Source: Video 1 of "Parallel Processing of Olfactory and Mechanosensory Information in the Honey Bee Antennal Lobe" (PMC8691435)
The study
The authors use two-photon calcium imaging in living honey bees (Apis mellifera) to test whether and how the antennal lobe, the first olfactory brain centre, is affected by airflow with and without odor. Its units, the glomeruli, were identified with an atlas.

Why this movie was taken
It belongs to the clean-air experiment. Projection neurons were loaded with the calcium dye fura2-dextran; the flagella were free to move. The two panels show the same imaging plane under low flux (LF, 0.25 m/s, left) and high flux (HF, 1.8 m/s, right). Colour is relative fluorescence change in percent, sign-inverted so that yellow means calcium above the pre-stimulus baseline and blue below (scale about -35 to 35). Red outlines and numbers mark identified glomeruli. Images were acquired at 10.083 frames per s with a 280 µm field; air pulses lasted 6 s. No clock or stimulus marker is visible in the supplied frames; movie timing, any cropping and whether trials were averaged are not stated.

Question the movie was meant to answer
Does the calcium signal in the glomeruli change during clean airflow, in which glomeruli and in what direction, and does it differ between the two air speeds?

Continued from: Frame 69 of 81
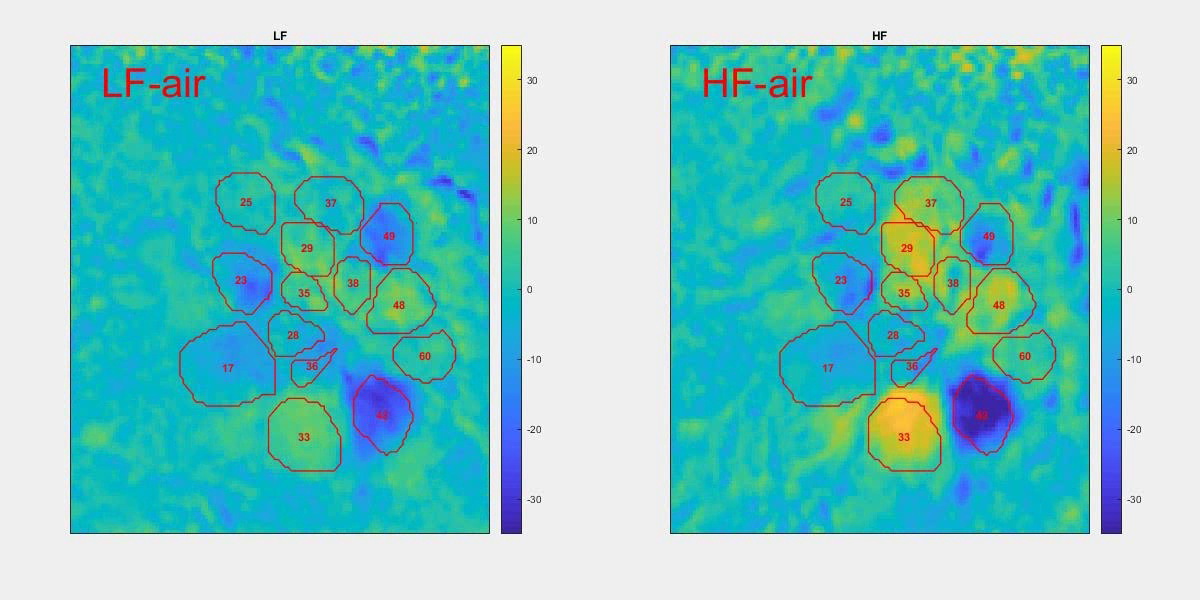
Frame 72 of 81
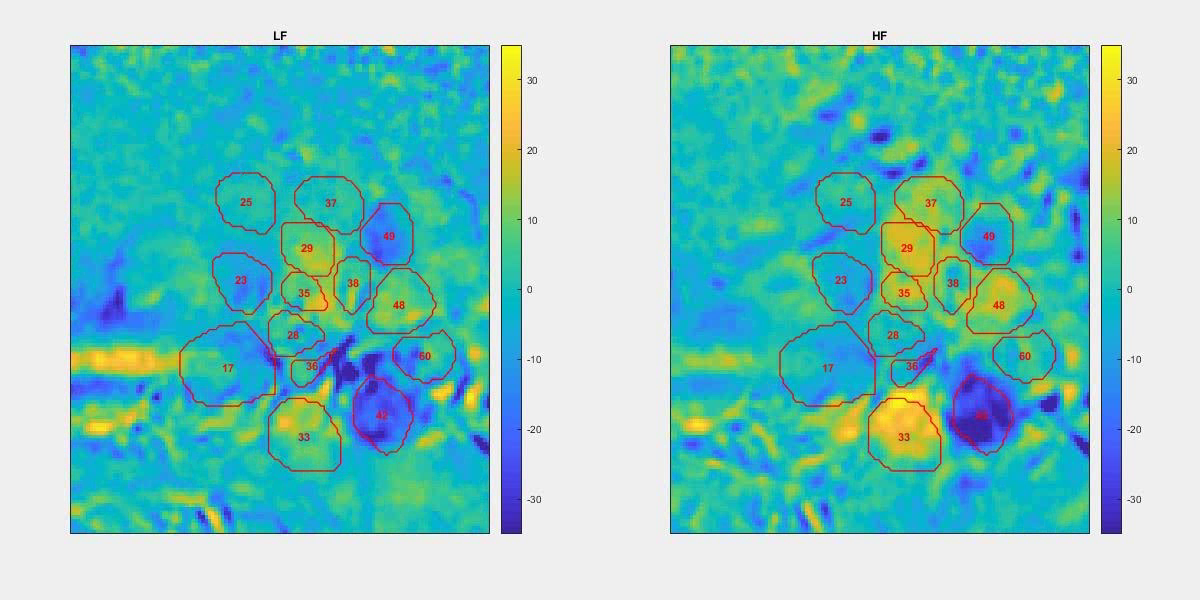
The wind has probably just stopped, but the lobe's output still carries its imprint. The air labels vanish after about 60 frames, matching a 6 s pulse if each movie frame is one acquired image. In the first image without labels, projection neurons in 33 and 42 hold their opposite shifts almost unchanged, and 49 and 23 stay lowered. Residual airflow, continuing synaptic drive or slow calcium clearance could each explain this lag.

The brain then jolts abruptly: paired bands cross both panels from beside 17 to beyond 42, breaking up 33, 42 and LF's 35, while tissue around 25 and 37 is largely spared. Line-by-line scanning would produce this if movement began partway through the image, so 42's apparent partial recovery under LF is not trustworthy.

A jolt follows each label change and strikes both panels in the same image. It returns at the same two moments in companion recordings with air, and is missing from a companion panel that received no air pulse. Switching the air therefore probably moves the brain, through changing air pressure, a valve knock or a fast bee reflex. If so, the jolt marks the true end of the wind, and much of the apparent lag disappears.

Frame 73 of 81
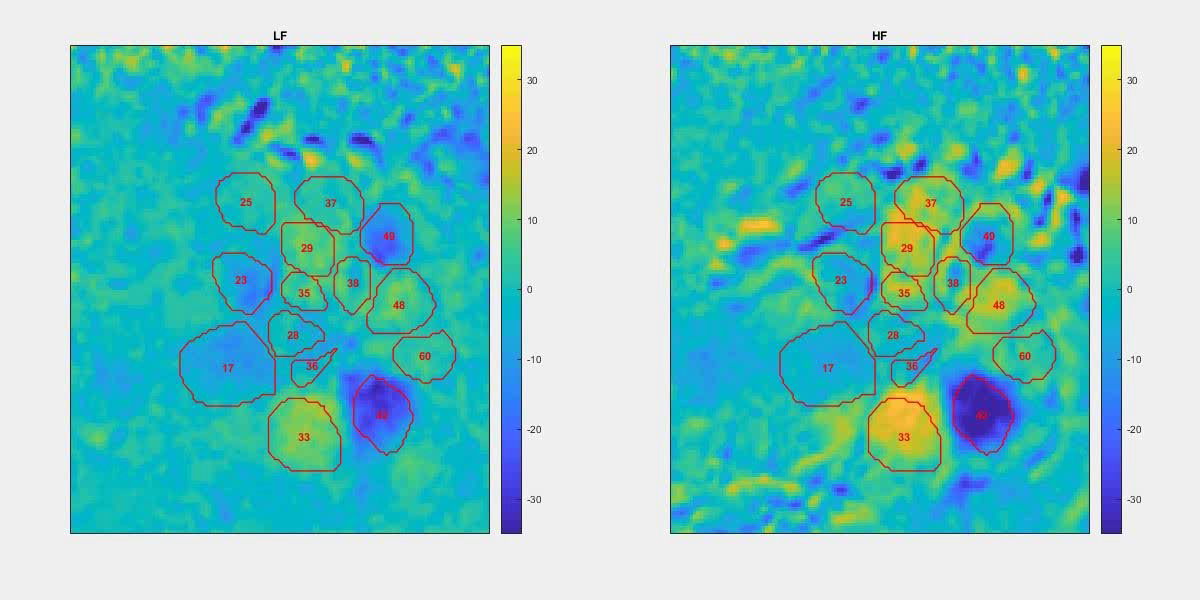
Projection neurons still carry the wind response about 0.2 s after the air labels vanished, and only 0.1 s after the jolt that probably marks the air's end. As the jolt clears from their part of the lobe, 33 and 42 regain coherent, opposite shifts: about 10% up and 25-30% down under LF, against 20-25% up and near the scale's floor under HF. The apparent recovery of 42 under LF was therefore displacement, as suspected. Glomerulus 17 remains lowered too, as do 23 and 49, though these two have become shallower under HF. Slow calcium clearance could explain the persistence of 33, while 42 must still await renewed input or release from inhibition; lingering airflow could sustain both.

Under LF the disturbance has swapped places, sparing 17, 33 and 42 but streaking tissue beyond 25 and 37. A jolt spanning the end of one scan and the start of the next would do this, implying a twitch or knock of roughly 0.1 s. HF is still streaked more widely, so the shallower dips in its 23 and 49, and any small change in its 29, 37 and 48, cannot be trusted from this image.

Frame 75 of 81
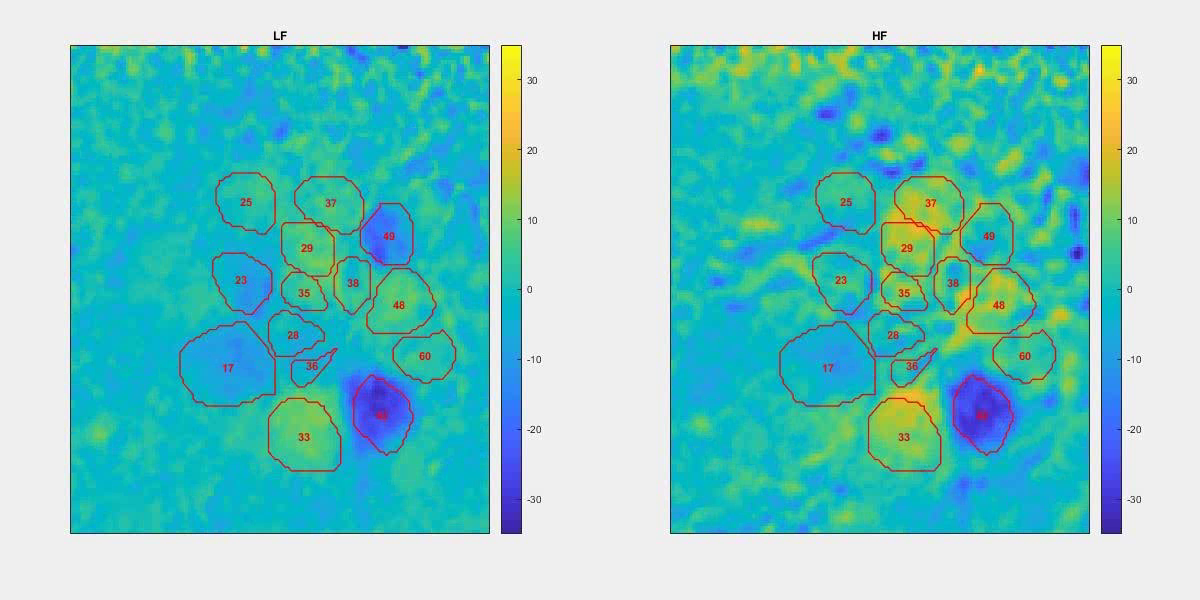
The stronger-wind response is starting to unwind, about 0.4 s after the air labels vanished. Under HF, projection neurons in 33 slip from 20-25% to roughly 15% above baseline at their core, and those in 42 lift off the scale's floor to about 30% below. Because both held steady through earlier brain shifts and now move toward baseline together, this is probably real recovery: 33 loses antennal drive and clears calcium, while 42 regains spontaneous input or escapes inhibition. Clipping at the floor may have hidden an earlier start in 42.

Glomerulus 23 has moved further still under HF and is already at baseline, ahead of 33. Streaks cross its edge, but its centre is level too, so its suppression has probably been lifted quickly, as if local inhibition or a silenced receptor input ended with the wind. Glomerulus 49 also looks level, less reliably, because it lies nearer the disturbed tissue.

Under LF, 33 stays near 10% and 42 about 25-30% below, with 17, 23 and 49 still lowered. Offset is therefore later in the slower air. Lingering air is an unlikely explanation alone, since 23 and 49 started together at the two speeds; the circuit may instead be released more abruptly when stronger drive stops.

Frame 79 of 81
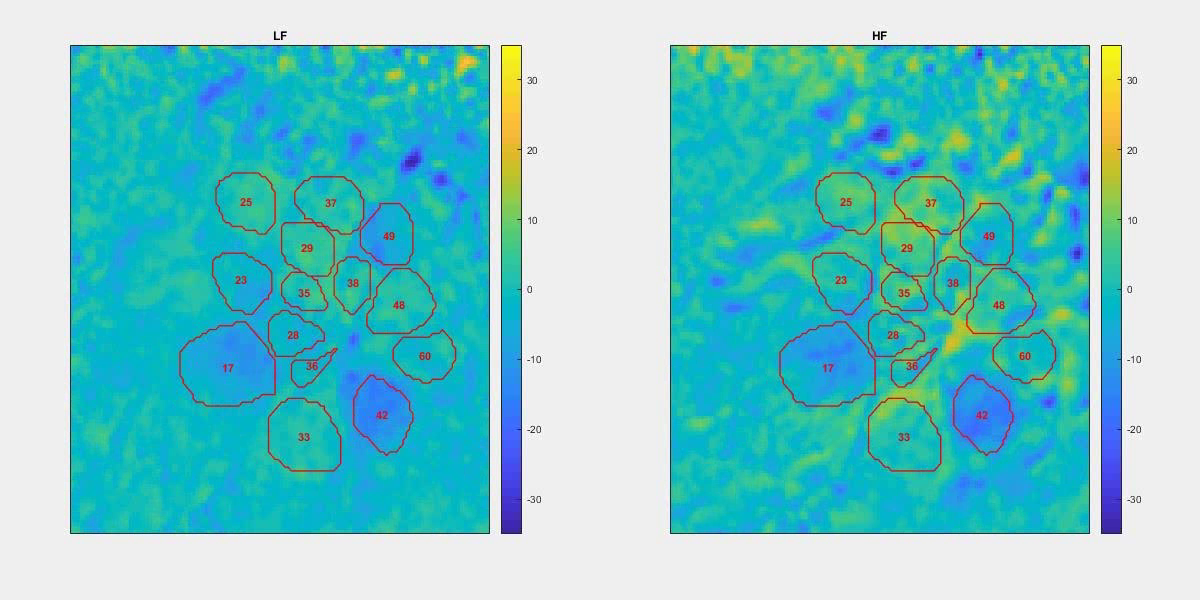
Lobe output is now returning to rest at both air speeds, about 0.8 s after the air labels vanished, as expected if the tonic response depended on continuing wind. Projection neurons in 33 fall steadily to within a few percent of baseline, while 42 climbs back to roughly 15% below in both panels, so most of the air-speed difference disappears. The rapid fall in 33 implies that antennal drive stops and calcium clears within a fraction of a second. Glomerulus 42 still has further to go, probably because its spontaneous input returns, or its inhibition decays, only gradually.

Under LF, 23 and 49 also ease and 48 fades, starting one frame after my last note, so LF trails HF by only about 0.1 s in 33. Glomerulus 23 stays at baseline under HF.

Glomerulus 17 moves the other way under HF: its projection neurons sink from about 5% to 8% below baseline as 33 and 42 recover, while under LF they remain similarly low. The end of strong wind thus deepens suppression here, perhaps through slow inhibition or the loss of some weak wind-driven excitation that had been masking it.

Streaks persist beyond 37 under HF and return under LF, leaving small shifts nearby insecure.

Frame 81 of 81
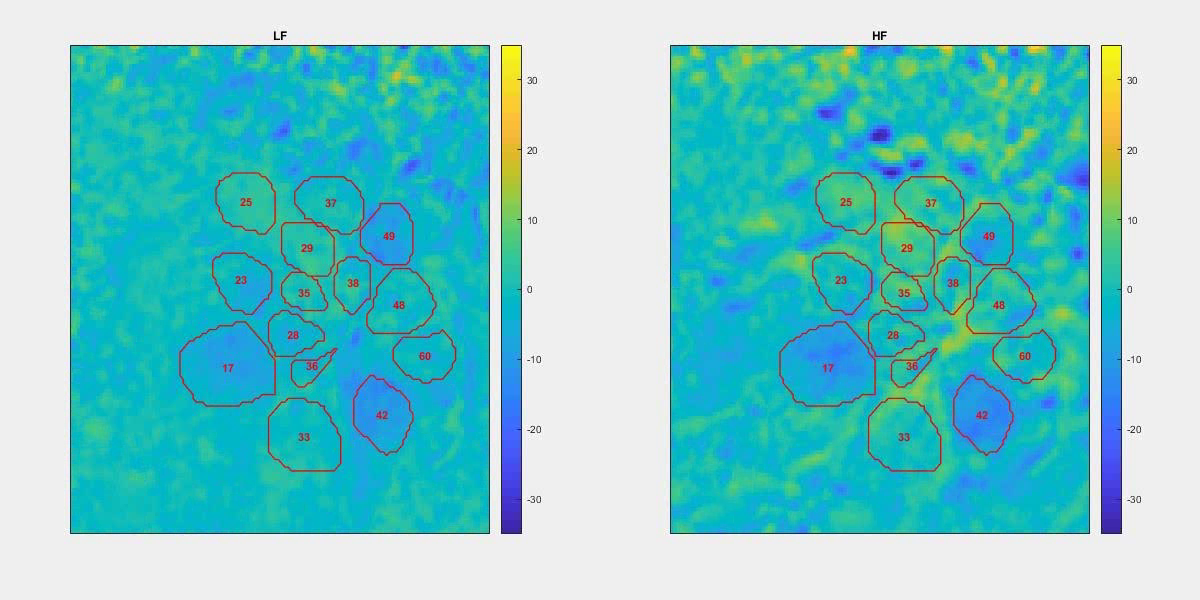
Projection neurons are still recovering when the movie ends, about 1 s after the labels vanished, and each suppressed output recovers on its own schedule. Glomerulus 33 stays within a few percent of baseline at both speeds, whereas 42 has risen only to about 10-12% below, so its suppression outlasts 33's excitation. Glomerulus 23 contradicts any general rule: it is near baseline under HF, where it recovered before 33, and only about 4% low under LF.

Glomerulus 17 ends roughly 7-9% below in both panels. Under HF that is about twice its depth during the wind, so it is a response to the wind's end rather than slow recovery. Bleaching would look like a calcium rise on this inverted scale, so it cannot explain the dip; slow inhibition could. In odor recordings, bee projection neurons also show inhibition that outlasts the stimulus (PMC11377060).

Under LF, 49 is still evenly lowered by about 8%, so its easing has stalled. HF streaks persist beyond 37, leaving faint rises in 29, 35 and 37 insecure.

Overall, clean air moves lobe output both ways: 33 is excited and 42 suppressed, more strongly and sooner in faster air, while 23 and 49 fall together and by similar amounts at both speeds. Whether mechanosensors or receptor neurons supply the drive remains unseen.

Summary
Projection neurons collect antennal input in glomeruli, under control by local neurons, and carry it to higher brain centres. Their calcium shows that clean wind reshapes this output in both directions. At one acquired image per movie frame, the lobe rested for about 0.9 s before the air labels appeared, and a brief brain jolt 0.2 s later probably marks the air's arrival. By 0.4-0.5 s after the labels, under HF, 33 had risen and 42 had fallen, while 23 and 49 began to fall at both speeds together. LF followed more weakly, about 0.25 s behind in 42 and nearly 0.5 s behind in 33. By about 3 s the response was mostly tonic: HF held the core of 33 at 20-25% above baseline and 42 near the scale's floor, while LF held them near 10% up and 25-30% down. Glomeruli 23, 49 and 17 were also lowered. Continuing antennal drive, with inhibition or reduced receptor input, probably maintained this state. After the labels vanished at about 7 s, 33 was almost back to baseline within 0.8 s, but 42 and 17 were still lowered at the end, about 8 s. Brain movements obscured some glomeruli.

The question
The movie answers this partly. Calcium clearly changes during clean airflow: 33 rises, 42, 23, 49 and 17 fall, and 48, 29 and 35 rise more modestly. Frames 15, 29, 49 and 69 show this, against rest in frame 1 and recovery in frames 75-81. Faster air gives an earlier, larger response in 33 and 42 (frames 15 and 49), and lifts 37 by about 10% where slow air barely moves it. Glomeruli 29 and 35 are also higher in fast air, even when the brain is steady (frame 29), whereas the difference in 48 is small and disturbed by movement. Glomeruli 23 and 49 fall at the same time and to similar depth at both speeds. One plane, with unknown averaging and no statistics, cannot show how general this is, and the dye cannot separate mechanosensory from receptor-neuron drive.

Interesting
Suppression seems to come in two forms: 42 deepens with wind speed, while 23 and 49 fall equally and simultaneously at both. Weak wind may already remove most spontaneous drive in 23 and 49. I am moderately confident of the pattern, less so of the cause. Testing several air speeds on an unclipped scale, with recordings of resting firing, would help.

Glomeruli leave the wind state differently. Glomerulus 42 recovers more slowly than 33, 23 recovers sooner than 33 under HF, and 17 sinks further after fast air stops. The deepening of 17 and the early return of 23 recur in a companion recording of the same plane. Slow inhibition in 17 and 42 could mark recent wind and alter the next odor response, but that is a guess. Longer recordings, GABA-receptor blockers and odor given just after wind would test it.

The lag of slow air is selective: up to about 0.5 s in 33, absent in 23 and 49, and only about 0.1 s at offset in 33. Late arrival of the air cannot explain this, so gradual build-up of excitatory drive may contribute, and latency could signal wind speed. In a companion panel with a waggle stimulus but no air pulse, 42 falls and 37 and 48 rise while 33 moves little. If that stimulus is mainly mechanical, the responses of 42, 37 and 48 may share a mechanosensory source that 33 lacks. My confidence is low. Recording with flagella free or fixed, and measuring airflow at the antenna, would test this.

